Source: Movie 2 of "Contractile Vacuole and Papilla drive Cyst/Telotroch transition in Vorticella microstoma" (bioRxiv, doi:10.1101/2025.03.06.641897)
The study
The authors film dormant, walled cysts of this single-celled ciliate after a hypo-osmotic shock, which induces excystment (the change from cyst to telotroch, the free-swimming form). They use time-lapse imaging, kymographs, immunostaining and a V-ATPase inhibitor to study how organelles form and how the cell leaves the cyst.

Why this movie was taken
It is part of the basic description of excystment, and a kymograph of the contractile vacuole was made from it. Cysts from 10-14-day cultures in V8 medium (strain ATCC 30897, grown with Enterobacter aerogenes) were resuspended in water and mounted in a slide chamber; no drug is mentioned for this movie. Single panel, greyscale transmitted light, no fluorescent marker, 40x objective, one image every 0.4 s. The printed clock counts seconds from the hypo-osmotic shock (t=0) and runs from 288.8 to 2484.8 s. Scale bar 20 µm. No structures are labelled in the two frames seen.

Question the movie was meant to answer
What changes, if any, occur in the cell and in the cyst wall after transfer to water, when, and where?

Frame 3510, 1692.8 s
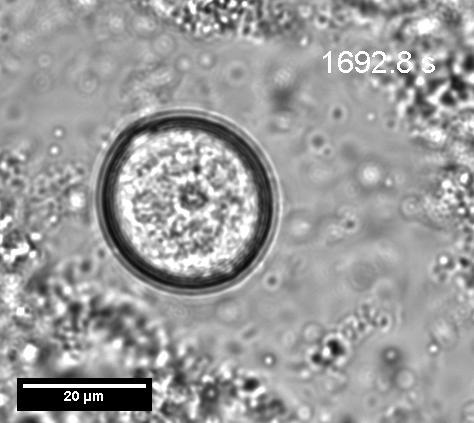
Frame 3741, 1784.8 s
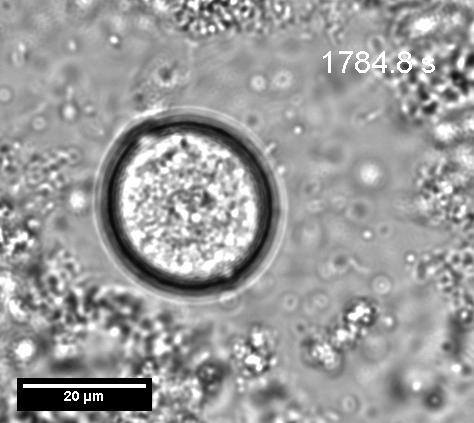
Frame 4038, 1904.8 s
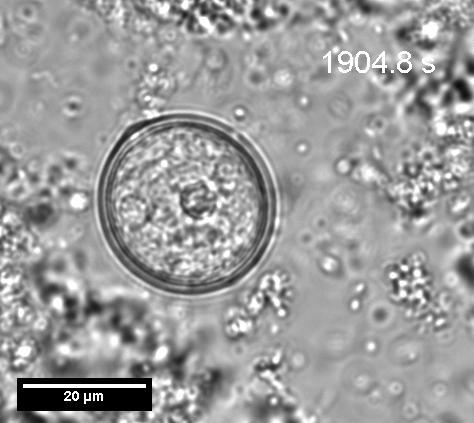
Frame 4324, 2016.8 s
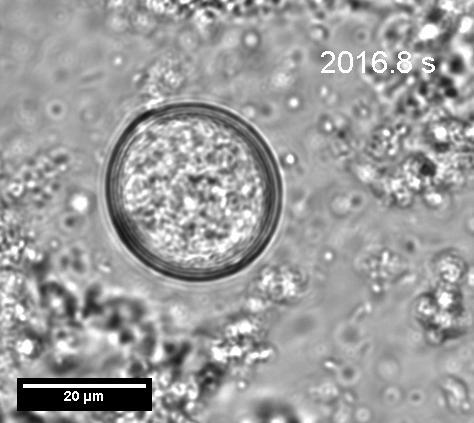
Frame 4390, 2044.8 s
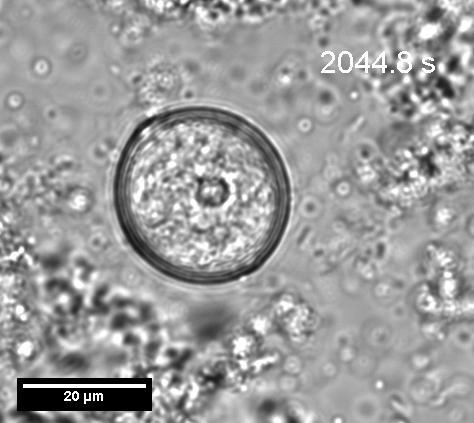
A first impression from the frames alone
The cell pumps a large fraction of its own volume inside a closed wall without visible swelling or a gap until the last moments. Seen in frames (notes): from about 1900 to 2350 s the vacuole empties every 20-32 s at roughly 5-6 µm³/s. That totals about 2,500 µm³, near a fifth of a 28 µm sphere. The cyst stays at 28-30 µm with no resolved gap until a pocket widens from about 2396 s. Inference: expelled water must leak out through the wall or re-enter the cell, so most pumping is circulation. A lasting fluid space would need osmolytes trapped outside the cell or a wall that becomes less leaky. One possibility is that the vacuole fluid, or material secreted late, supplies the osmolytes and turns futile pumping into pressure on the wall.

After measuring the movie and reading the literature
Pumped water leaves no matching early gap
In one filmed cyst the cell pumps out water worth roughly a fifth to a third of the cyst volume with no matching gap in the frames that can be judged, and in the movies of this paper the late bulge in the wall is filled by the cell rather than by a pocket of fluid.

What is missing comes first. Wall permeability, pressure and 3D volume were not and cannot be measured here; the water budget rests on one cyst; and Movie 2 is out of focus from about 2100 to 2352 s, exactly when a space might open.

A freshwater cell pumps out water that enters by osmosis. Vorticella does this inside a closed cyst, so where does the water go? In Movie 2 I detected 37 vacuole cycles. The 20 after 1900 s expelled about 2,100 µm3, and all together about 3,460 µm3, 18% and 30% of a 28 µm sphere, good to about 25%. Had the output from 1600 s stayed under a rigid wall, the cell should have withdrawn about 1.7 µm. In sharp frames its edge moved 0.2 µm up to 2392 s. Against a strict "no swelling, no gap", outer radius was 2-3% larger after 2356 s, and the inner dark ring had become paler across the blind interval; focus may explain both.

Movie 1 is steadier. Its cell-side line moves slightly outward while the vacuole beats, the wall bulges from frame 1700, and the line retreats by 0.6-0.9 µm only after about 1900-2000. The bulge contains cell body and a nucleus (Fig. 2E). A cell-filled bulge is seen in 3 of 3 movies; the order bulge-then-rim was measured in 1. Two cautions apply: my outer-line tracker was pinned at its limit in much of Movie 1, and the empty wall shows two contours 1.2-1.5 µm apart, so the late rim may be mostly wall, not fluid.

So circulation through a permeable wall is the best inference, not a demonstration. The proposal that a late fluid pocket opens the wall is not supported: the bulge holds the cell. It is not excluded either, since the hand-traced rim (up to ~1,750 µm3) is of the order of late output. Some late fluid does stay, in the oral cavity, which widens stepwise with the last pulses (Fig. 5C).

The authors plot these pulses, report wall stretching and propose turgor from cell growth, later also actin. Figs 1, 4, 7, 8 and the supplementary figures were not viewed. The nearest paper opened is on Colpoda, where the vacuole stops and swells to burst the wall; here pulsing continues. What is left as new is a rough water budget for one cyst. Dextran exclusion and 3D volumes would decide.

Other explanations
1) Late vacuole fluid trapped by osmolytes or a tighter wall pressurises it (first reader). For: hand-traced late rim volume in Movie 1 up to ~1,750 µm3, the order of late output (~11 pulses, ~1,200 µm3 if radius is 3 µm; estimated, because the fit mis-sized late vacuoles); outer wall further out late (about 0.3-0.5 µm from frames 1-300). Against: the bulge holds the cell and begins first (1 movie), and much of the rim may be wall thickness. About 8%.
2) Late fluid retained in the oral cavity: Fig. 5C shows it widening stepwise with the last ~11 pulses. A partial sink; its volume was not measured. About 80% as a contributor.
3) Gap above or below the focal plane. A uniform gap is limited to ~0.2 µm in sharp frames; a polar cap is untested. About 15%.
4) Vacuole volume overestimated (shape, incomplete emptying): could halve the budget. About 15%.
5) Rim change is wall decompression or swelling rather than fluid. Fits the two-contour empty wall; untested. About 40%.
6) Actin push at the leading edge: actin enrichment in Fig. 6, proposed in the published text. Compatible; about 50% contributes.

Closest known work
Nearest: PMC4070682, Colpoda cucullus (opened). Contractile vacuole pulses ~30 min inside the cyst, then a non-pulsating vacuole swells and bursts the wall; passive inflow is argued to be balanced by turgor of the rigid wall. Same: pumping in a closed cyst whose wall resists swelling. Differs: there the vacuole stops and stores water; here pulsing continues to release. Left as new: only a rough water budget for one Vorticella cyst.
PMC13731103, published version of this study (keyword passages): same cysts; turgor or actin pushing proposed; no water budget in the passages returned.
PMC8891572, review (passages): escape by pore, cell movement or excystation vacuole.
PMC12818911, chytrid (passages): vacuoles in the wall-less stage, turgor in the walled stage; here both are likely together.
That walled algae pump through permeable walls is general knowledge; my search yielded no paper that I opened.

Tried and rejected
Pulse-locked averaging: too insensitive. Texture-edge cell boundary: unstable with focus. Automatic outline of the released cell: too wide. Harmonic-fit vacuole radius in Movie 1: locks to 1.25-1.5 µm on larger late vacuoles, volumes unused. Movie 1 outer-line tracking: pinned at its search limit for much of frames 600-2000, so my earlier statement that the rim narrowed from 0.66 to 0.32 µm is withdrawn. Whole-movie radius trend: saw-toothed by focus.

